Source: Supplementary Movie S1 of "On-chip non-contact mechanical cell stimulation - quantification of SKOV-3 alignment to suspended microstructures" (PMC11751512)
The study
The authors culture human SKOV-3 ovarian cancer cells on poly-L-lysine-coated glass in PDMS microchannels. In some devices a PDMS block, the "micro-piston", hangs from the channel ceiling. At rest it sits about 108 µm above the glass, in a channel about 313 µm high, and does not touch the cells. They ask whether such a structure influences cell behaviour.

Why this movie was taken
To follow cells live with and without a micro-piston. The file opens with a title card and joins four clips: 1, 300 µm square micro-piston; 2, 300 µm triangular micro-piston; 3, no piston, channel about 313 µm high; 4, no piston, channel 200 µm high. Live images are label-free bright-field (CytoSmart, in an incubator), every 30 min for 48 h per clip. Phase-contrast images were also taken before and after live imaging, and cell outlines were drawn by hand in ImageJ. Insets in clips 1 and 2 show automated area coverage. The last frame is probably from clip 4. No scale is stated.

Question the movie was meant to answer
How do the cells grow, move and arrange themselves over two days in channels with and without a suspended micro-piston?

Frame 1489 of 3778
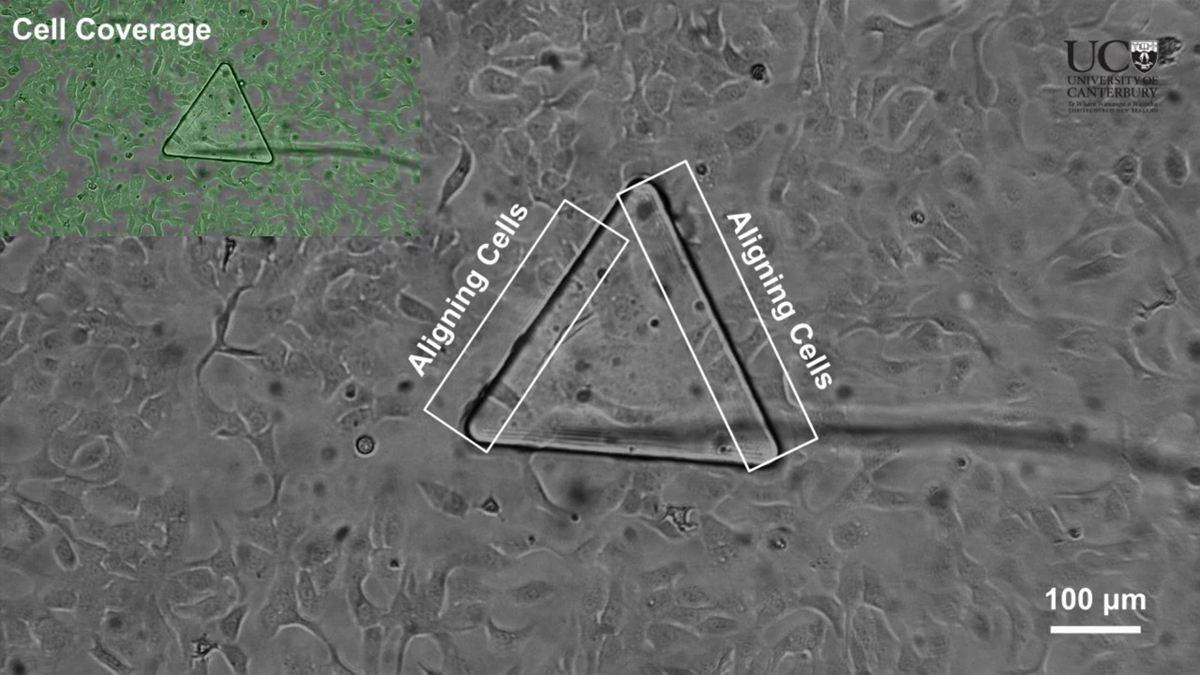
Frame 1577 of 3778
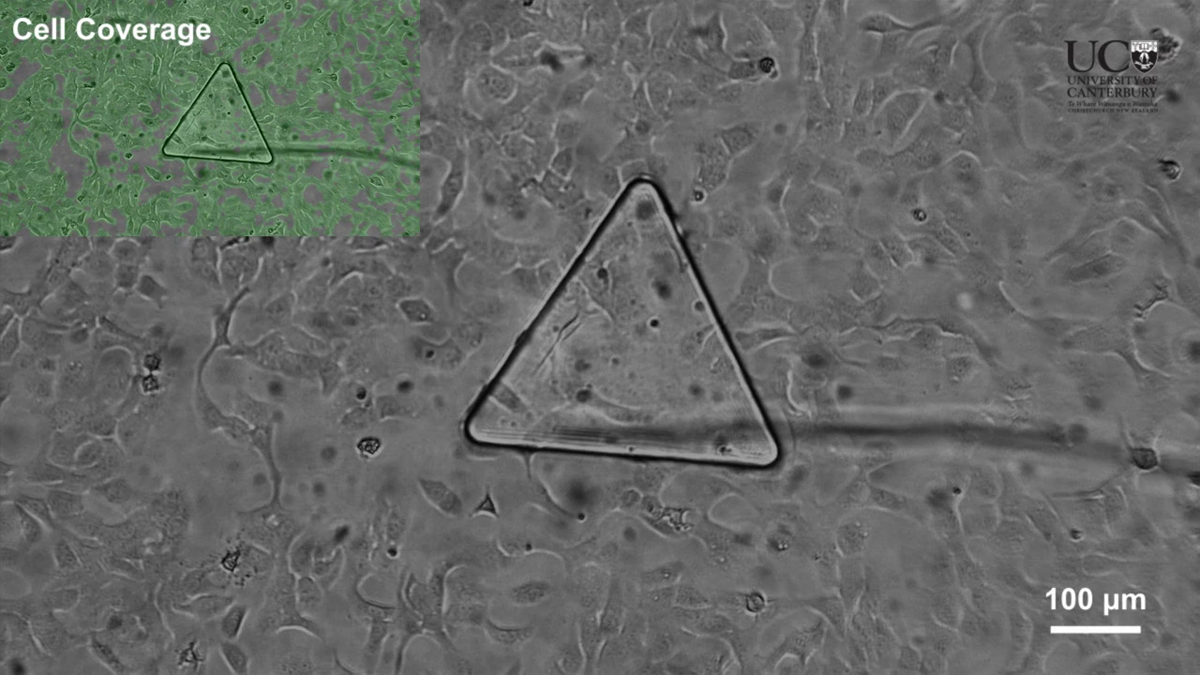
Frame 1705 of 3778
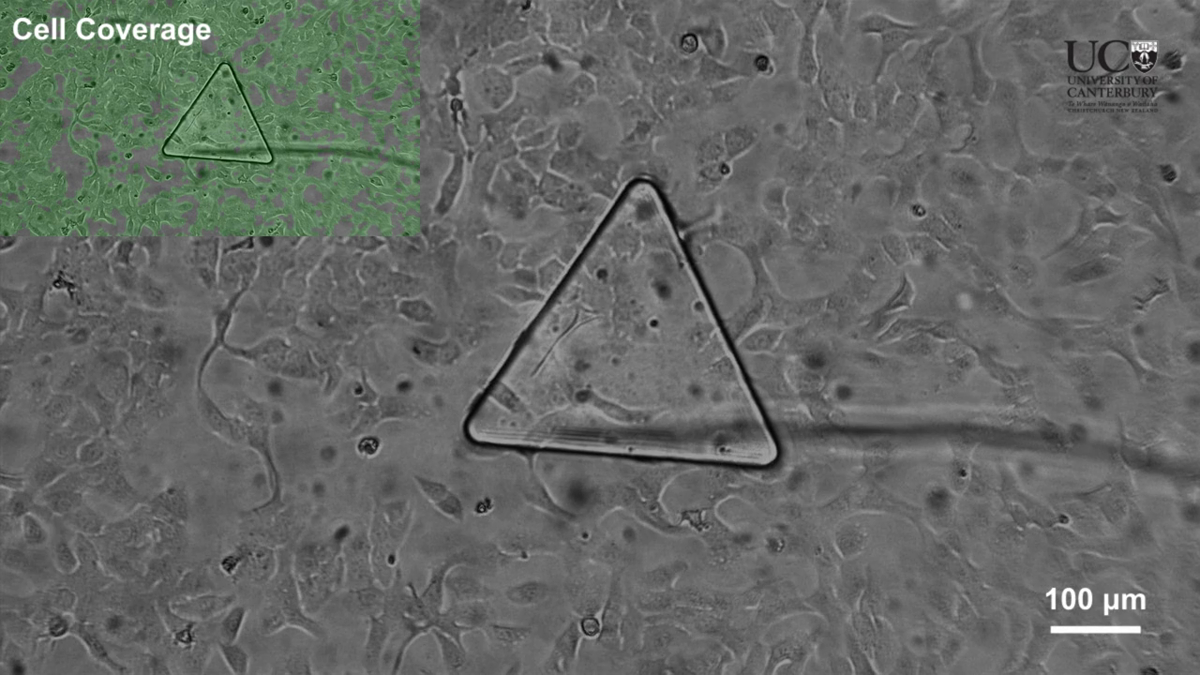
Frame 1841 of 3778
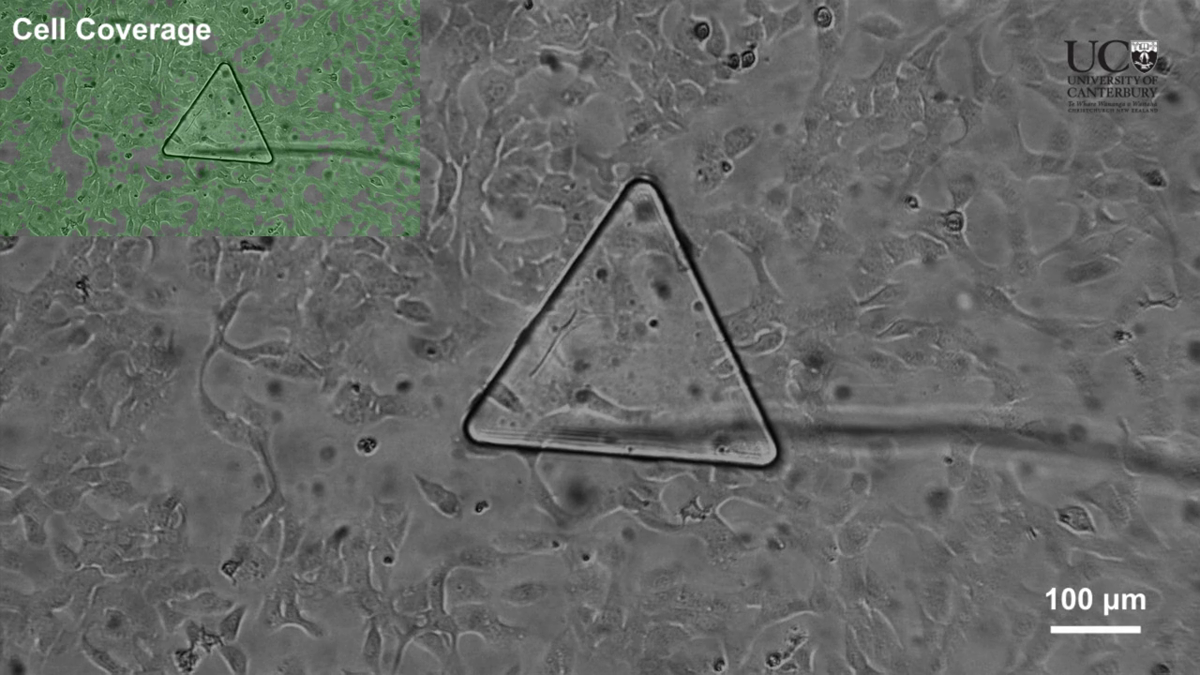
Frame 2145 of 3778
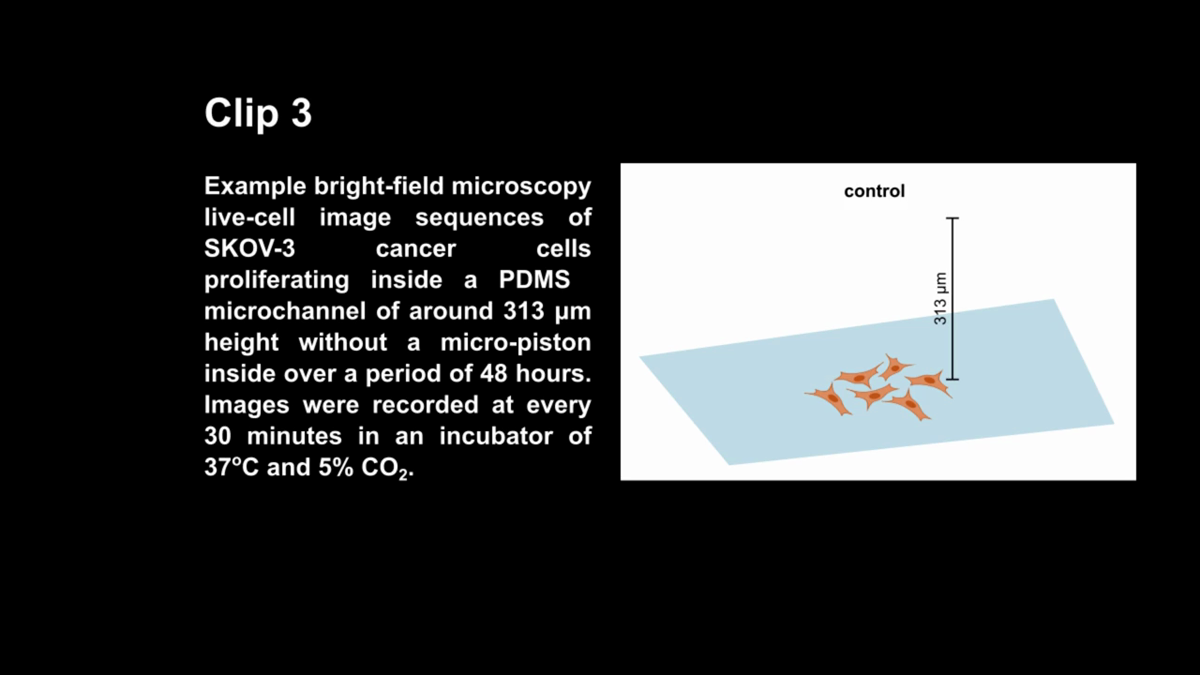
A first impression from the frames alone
At 0 h cells already line the left-facing edges of both pistons, while the right-facing edges are nearly bare. In the 0 h views, a closely spaced row of round cells follows the triangle's upper left edge, and most of the square's outlined cells lie on its left edge, with almost none on the right edge. These cells are round, so they have not had time to orient. Inference: loading flow around the hanging block, or sedimentation along its side wall, may print its outline into the starting cell pattern. Later order at the border would then partly inherit a seeding template. Chance and locally higher density at the upper left are alternatives, and some cells could be stuck to the PDMS wall rather than the glass.

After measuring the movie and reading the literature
Cell rows at piston edges resemble chance
In the two starting pictures examined, cells that seem to line the left edges of hanging blocks (6 cells at each left edge in the main count) are about as numerous as along random lines in the same pictures, though two other band choices lean weakly towards a left-hand excess.

The tests that would settle whether loading prints the piston's outline into the cell pattern (many devices, known or reversed flow, beads, a z-stack) cannot be run on this movie. What can be counted is two 0 h fields, one square and one triangle.

The first reader saw cells lining left-facing edges with right edges nearly bare. The outlines look that way: on the square, 7 of 15 lie nearest the left edge and 2 nearest the right. On the triangle a close row follows the upper-left edge.

Outlines are not a census. Only cells partly under the piston were counted by the authors. With all 257 cells located in the square panel, a band reaching 21 px outside the wall holds 6 on the left and 7 on the right; random lines hold 5.2 +/- 2.1. The best narrow row is 6 on each side. Right-hand cells stand a little farther out.

The triangle panel is the first live frame of clip 2. Its left edge holds 6 cells, against 5.75 +/- 2.3 for random lines, nearly all in the upper half within a cluster on both sides of the edge.

Several measurements lean the other way. A symmetric band on the square gives 9 left and 6 right (P=0.08). A 50-px outside band on the triangle gives 12 left (P=0.09); its right edge is low (P=0.07) and its bottom edge empty (P=0.003), perhaps hidden by wall shading. No left edge passes 5% in any band, but a weak left excess is not excluded. Random lines come from one field each and bands were chosen after looking.

Still figures are mixed by eye: Fig S2 circle and square are fuller on the right, while two Fig 4 pistons lean left. By 49 h the square's outlines are about even, 9, 10, 8 and 11; on the triangle the upper-left group remains.

The undersides are sparser: 15 cells and 0.40 of outside density under the square (CI 0.22-0.67), 13 cells and 0.59 under the triangle (CI 0.31-1.03). Clumping makes these intervals too narrow. A 108 um settling column against 313 um predicts 0.345 for static loading; the triangle fits this poorly (p=0.065), and the clips' loading mode is not stated. The group already retracts the piston for homogeneous seeding (PMC9815655), so a sparse underside is expected. Its cause here, and any link to alignment, are untested.

Verdict: the left-hand lining is not established; it is most likely small numbers seen through selective outlines.

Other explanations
1. Loading flow deposits cells upstream. For: both panels and two Fig 4 stills lean left. Against: no left edge passes 5%, Fig S2 leans the other way. Direction not found in the text read. Untested; about 12%.

2. Shorter settling column under the piston (108 of 313 um, expected ratio 0.345 for static loading). This explains a sparse underside, not a left-only row. For: 2 of 2 undersides are sparser; square 0.40, p=0.57 against 0.345. Against: only 1 of 2 differs clearly from 1; the triangle fits neither 1 (p=0.07) nor 0.345 (p=0.065) well; loading mode of the clips not stated. About 50% as cause of the sparse underside; untested. Limited entry of suspension under the block is an alternative.

3. Cells or debris on the PDMS wall. Fits the bright blobs on the lower-left and bottom wall; the upper-left row lies among in-focus cells. About 5% for the row.

4. Dark wall shading hides cells on some edges. Plausible for the triangle right and bottom; the square's right-hand cells are visible. About 10%, contributory.

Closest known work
PMC9815655 (opened at passages) is nearest: same group and device. It retracts the piston during loading 'to favour flow of seeding solution for homogenous distribution of cells', so uneven seeding under an unretracted piston was anticipated. It does not, in those passages, count cells at edges. Left as new here: only counts from two stills, ratio 0.40 and 0.59 under the pistons, and no established edge lining.

PMC11751512 (opened): the source; angles, not seeding density.

PMC5948308 (search opening only): flow rate and cell deposition on scaffolds; different geometry.

Searches on channel height, sedimentation and pillars returned no paper on cell rows at the rim of a hanging block, but matched poorly.

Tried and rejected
1. Counting only outlines (7 left, 2 right of 15): rejected as density evidence, because the rule omits cells just outside the right edge.
2. First blob detectors gave false hits on the wall; removed by hand before counting.
3. Automatic detection was masked near the triangle; cells there were placed by eye.
4. The tight square row, 6 in 11 px: reached by 17% of random lines.
5. Treating the triangle live frame and its panel as two observations: same image.
6. Choosing one band only: other bands lean left (P 0.08 and 0.09), and are reported.

